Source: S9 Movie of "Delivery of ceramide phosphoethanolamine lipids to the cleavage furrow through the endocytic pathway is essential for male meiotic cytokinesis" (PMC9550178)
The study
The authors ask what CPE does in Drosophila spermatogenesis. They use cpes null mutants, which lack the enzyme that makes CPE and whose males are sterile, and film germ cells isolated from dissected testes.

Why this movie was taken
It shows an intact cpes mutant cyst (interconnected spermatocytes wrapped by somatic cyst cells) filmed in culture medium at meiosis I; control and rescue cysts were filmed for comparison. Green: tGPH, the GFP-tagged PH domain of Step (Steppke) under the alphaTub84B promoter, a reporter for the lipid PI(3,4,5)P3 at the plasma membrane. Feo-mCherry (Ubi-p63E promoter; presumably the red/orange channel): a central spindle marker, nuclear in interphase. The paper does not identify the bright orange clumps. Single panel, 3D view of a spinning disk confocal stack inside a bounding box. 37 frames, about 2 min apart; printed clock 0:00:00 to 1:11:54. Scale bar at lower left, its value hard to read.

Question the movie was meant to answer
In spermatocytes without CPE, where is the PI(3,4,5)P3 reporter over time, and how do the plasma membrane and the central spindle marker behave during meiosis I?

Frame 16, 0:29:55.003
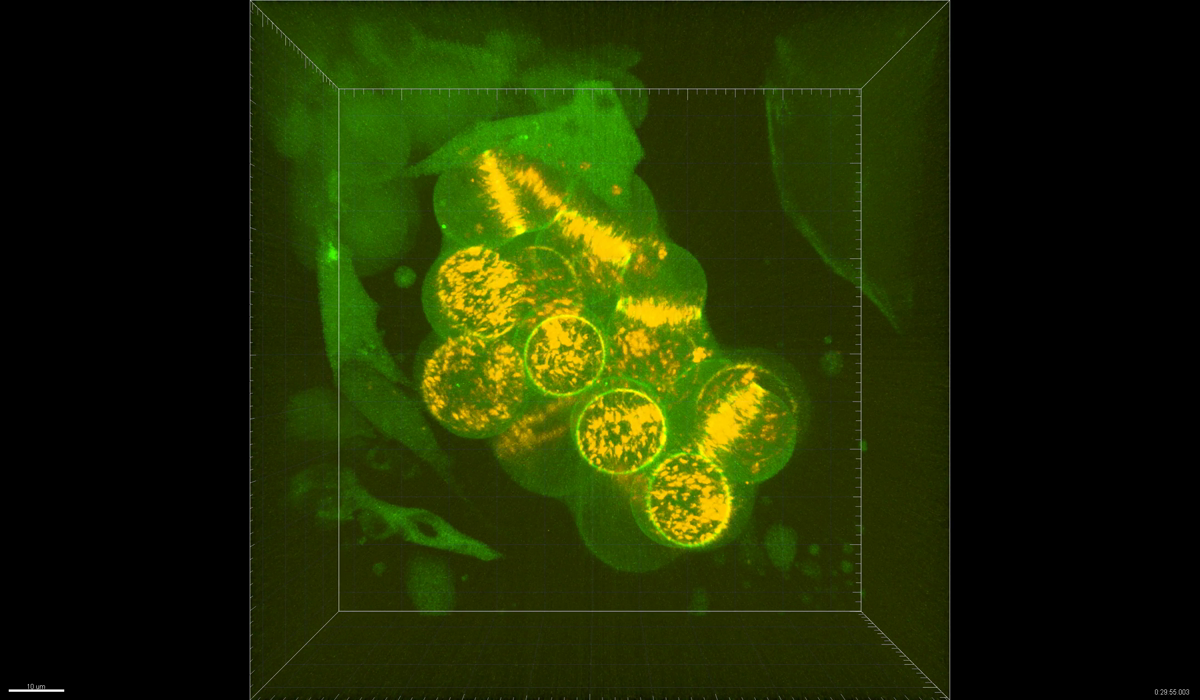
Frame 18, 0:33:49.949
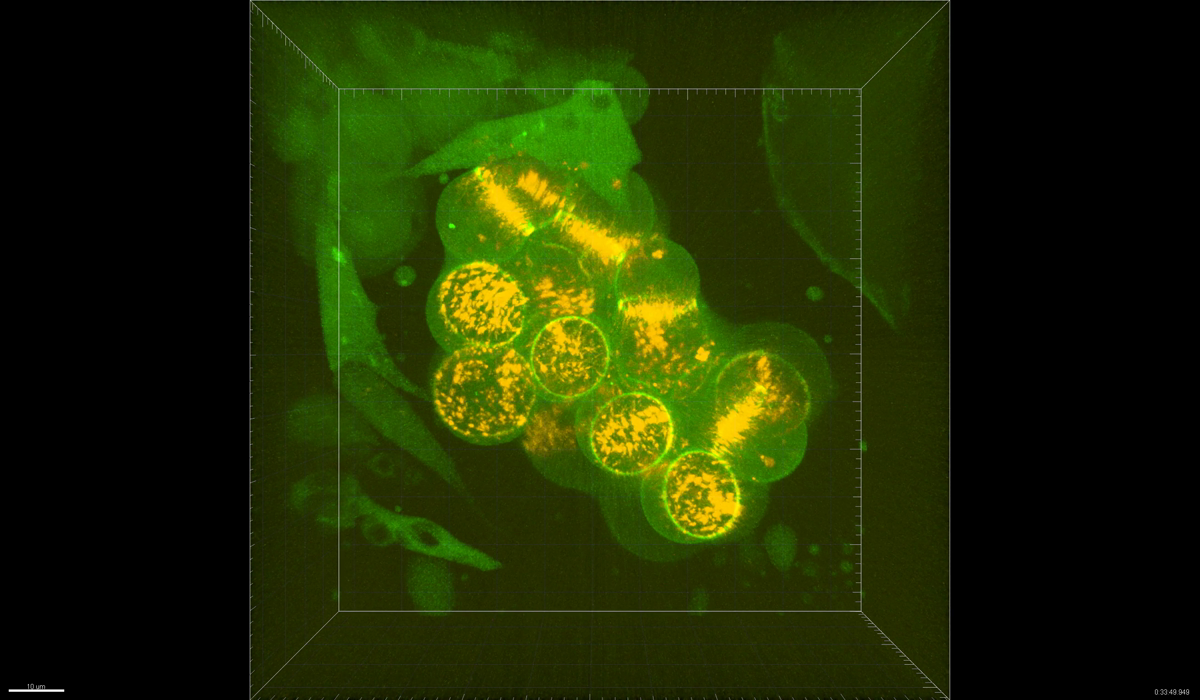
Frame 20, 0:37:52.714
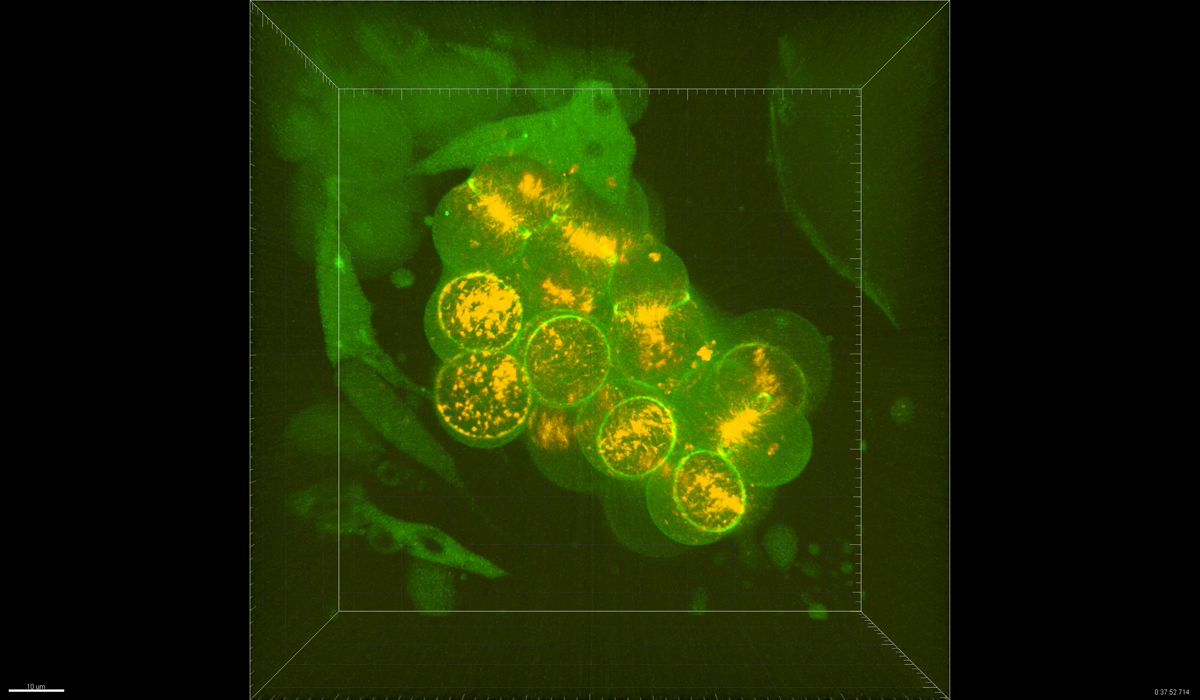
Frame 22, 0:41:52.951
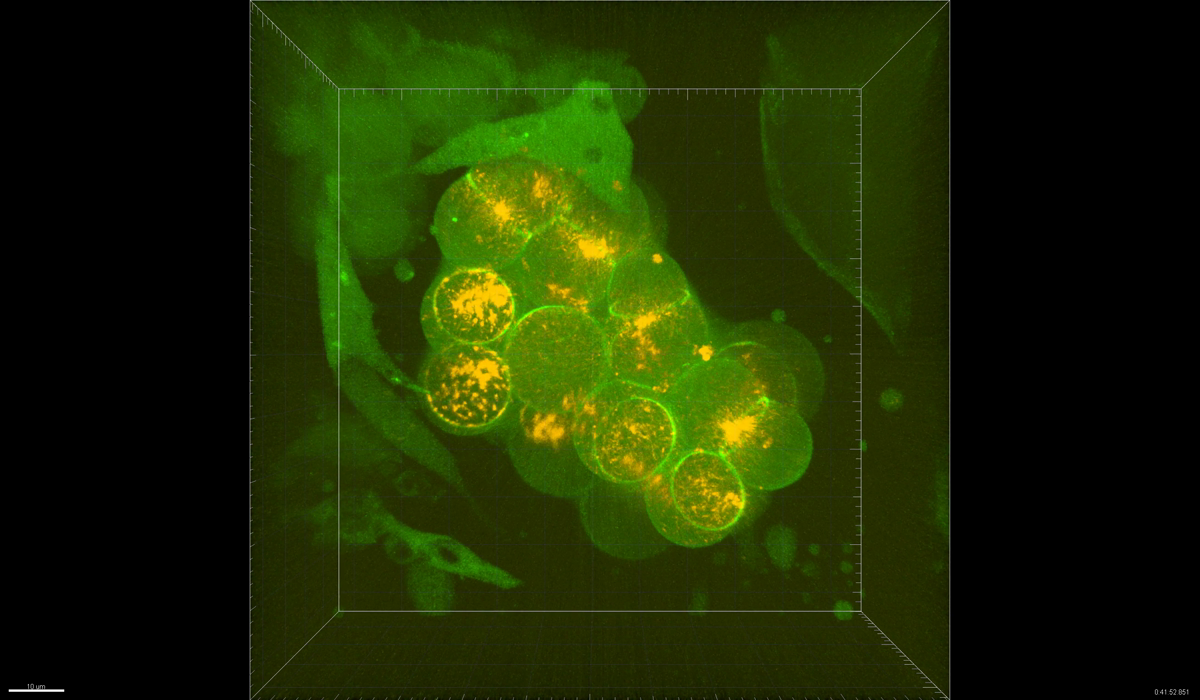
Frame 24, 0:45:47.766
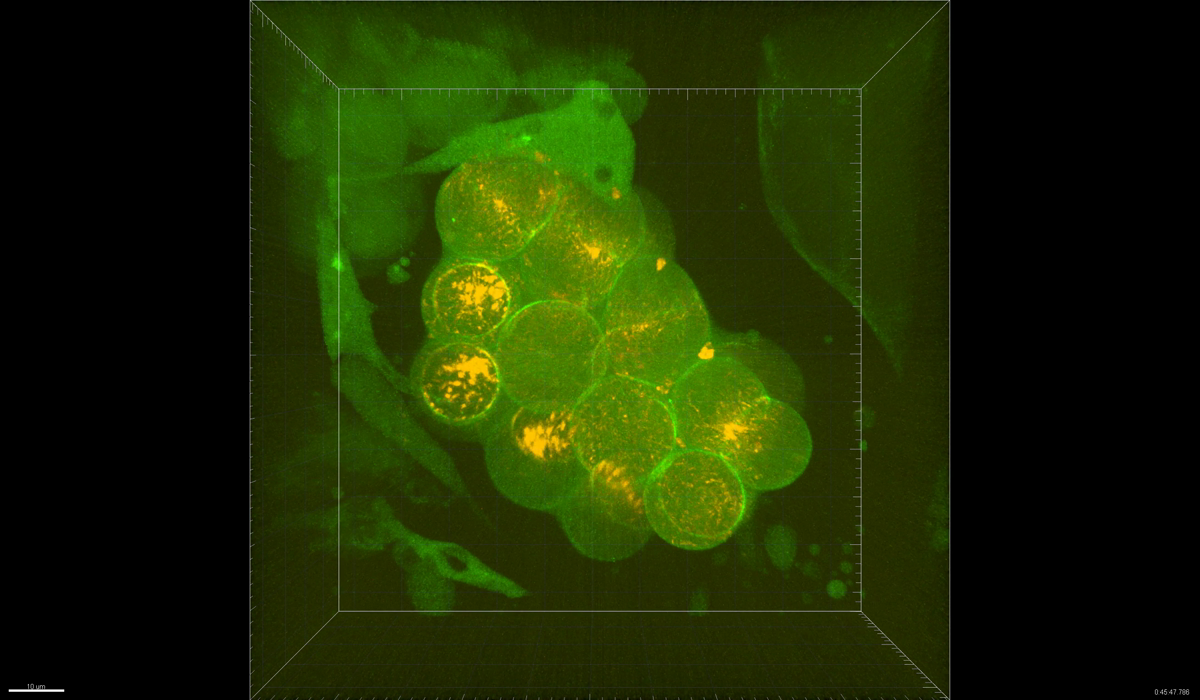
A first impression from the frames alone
The midzone withdraws inward while equatorial tGPH foci stay at the membrane. Seen: from about 33:50 to 42 min the Feo plates fray at their ends and shrink to central tufts, while bright tGPH points at the notches stay almost as far apart, leaving gaps between bundles and membrane. The notches flatten only afterwards. In a normal division midzone and furrow narrow together. Inference: CPE loss may weaken the attachment of cortex or peripheral microtubules to the furrow membrane, so the midzone collapses alone. The PI(3,4,5)P3 focus outlasts cortical Feo but does not hold the furrow.

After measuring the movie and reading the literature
Spindle midzone shrinks away from stalled furrow
In fly sperm-forming cells that lack one membrane lipid, the bundle of microtubules in the middle of the dividing cell shrinks away from a furrow that stops partway and then reopens; the source paper already reports this separation.

What cannot be tested here comes first: these are rendered 3D views without a tubulin, linker or membrane-dye channel, so the cause of the separation is open.

During male meiosis I the contractile ring and central spindle normally shrink together. In this cyst lacking ceramide phosphoethanolamine they part. I measured three side-on cells along the line between their tGPH foci. Two are clear. In cell A the foci closed from 91 to 76 pixels and then separated to 94, while Feo narrowed from 87 to about 30 and the end gaps grew from 2-3 to about 30 pixels at frame 22. In cell D the Feo/foci ratio fell from 0.94 to 0.39. Cell C fell too, but with uneven gaps, because its tuft slid off the line. The foci brightened in all three, and the Feo centre stayed bright to frame 22 in A and D, so simple fading does not explain those two.

In S8 controls Feo and foci narrow together, to about 45 pixels between foci. One control held a ratio of 0.91-0.94; the other drifted from about 0.9 to 0.72, so a mild change of this kind is normal.

End-on cells qualify the picture. Mutant bundles do not fuse into a dense plate, and Feo fills less of the ring than in controls. But the outer-to-centre ratio overlaps controls, one cell simply fades in place, and faint Feo remains near the rim. They show a sparse, clumping midzone, not a clean inward withdrawal.

By eye, two of two other cpes movies repeat the separation: in S3 the myosin ring stays wide after Feo has become a tuft, and in S6 tufts lie away from the membrane. Control S2 and rescue S10 do not.

The first reader's cause, weakened attachment to the membrane, is one of three readings I cannot separate. The midzone may compact on schedule while only the furrow fails, or it may be poorly built, as S7 Fig suggests. Two-minute steps do not show whether retreat precedes the stall.

The paper already reports this. For this movie it states a disconnect between furrow and central spindle with PI(3,4,5)P3 unaltered, pictures it in Fig 4G, counts it as first defect in more than 80% of mutant cells, and plots the furrow reopening. Syndapin mutants show similar gaps. Only a short time course in three cells is added. The finding is real, already published and of low further interest.

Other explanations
Causes of the gap, none tested (the first three share the probability):
1. The midzone compacts on its own schedule and the furrow alone fails, 0.4. For: control Feo also narrows (73 to 34 px, ctl1 f8-17). Against: mutant bundles are also sparse.
2. Weak attachment of cortex or outer bundles to the membrane (first reader), 0.3. For: gaps open at the plate ends; similar gaps in Syndapin mutants. Against: faint rim Feo remains and outer/centre Feo overlaps controls.
3. A poorly built, unstable central spindle, 0.3. For: low fill, disorganised plate in S7 Fig. Against: the paper says initial assembly is normal.
Separate from these, artefact:
4. Projection, overlap, fading or saturation makes the whole effect, 0.05. Partly true for cell C, D f17-18 and late end-on cells; not for A or late D, and Fig 4G slices show the gap.

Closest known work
Nearest: PMC9550178 (source, passages opened): same movie, same finding, stated, pictured and counted. Left as new: only a short time course of Feo width against foci distance in 3 cells.
PMC3758542 (Syndapin, passages opened): spermatocytes with gaps between cortex and spindle, peripheral bundles that disintegrate, furrows that regress; differs in gene and markers (tubulin, PLCdelta-PH).
PMC4029619 (Orbit/CLASP, passages opened): peripheral microtubules contact the equatorial cortex; furrows arrest and regress in mutants; no lipid or tGPH.
PMC11050551 (COPII, passages opened): ring comes off the membrane and the furrow regresses; not spindle from ring.
PMC4631508 (exocyst, passages opened): little constriction, regression, less dense central spindle; no separation measured in the passages read.

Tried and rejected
Automatic endpoint search and first circle fit wandered onto neighbouring membranes; replaced by tighter searches, checked on straightened strips for side-on cells. E4 and E5 ring fits remain weak (ridge 8-22). E3 was fitted only in the first pass, C2 dropped. C3 output was cut off after f15. Order of retreat and stall: not resolved. Conversion to microns not attempted.

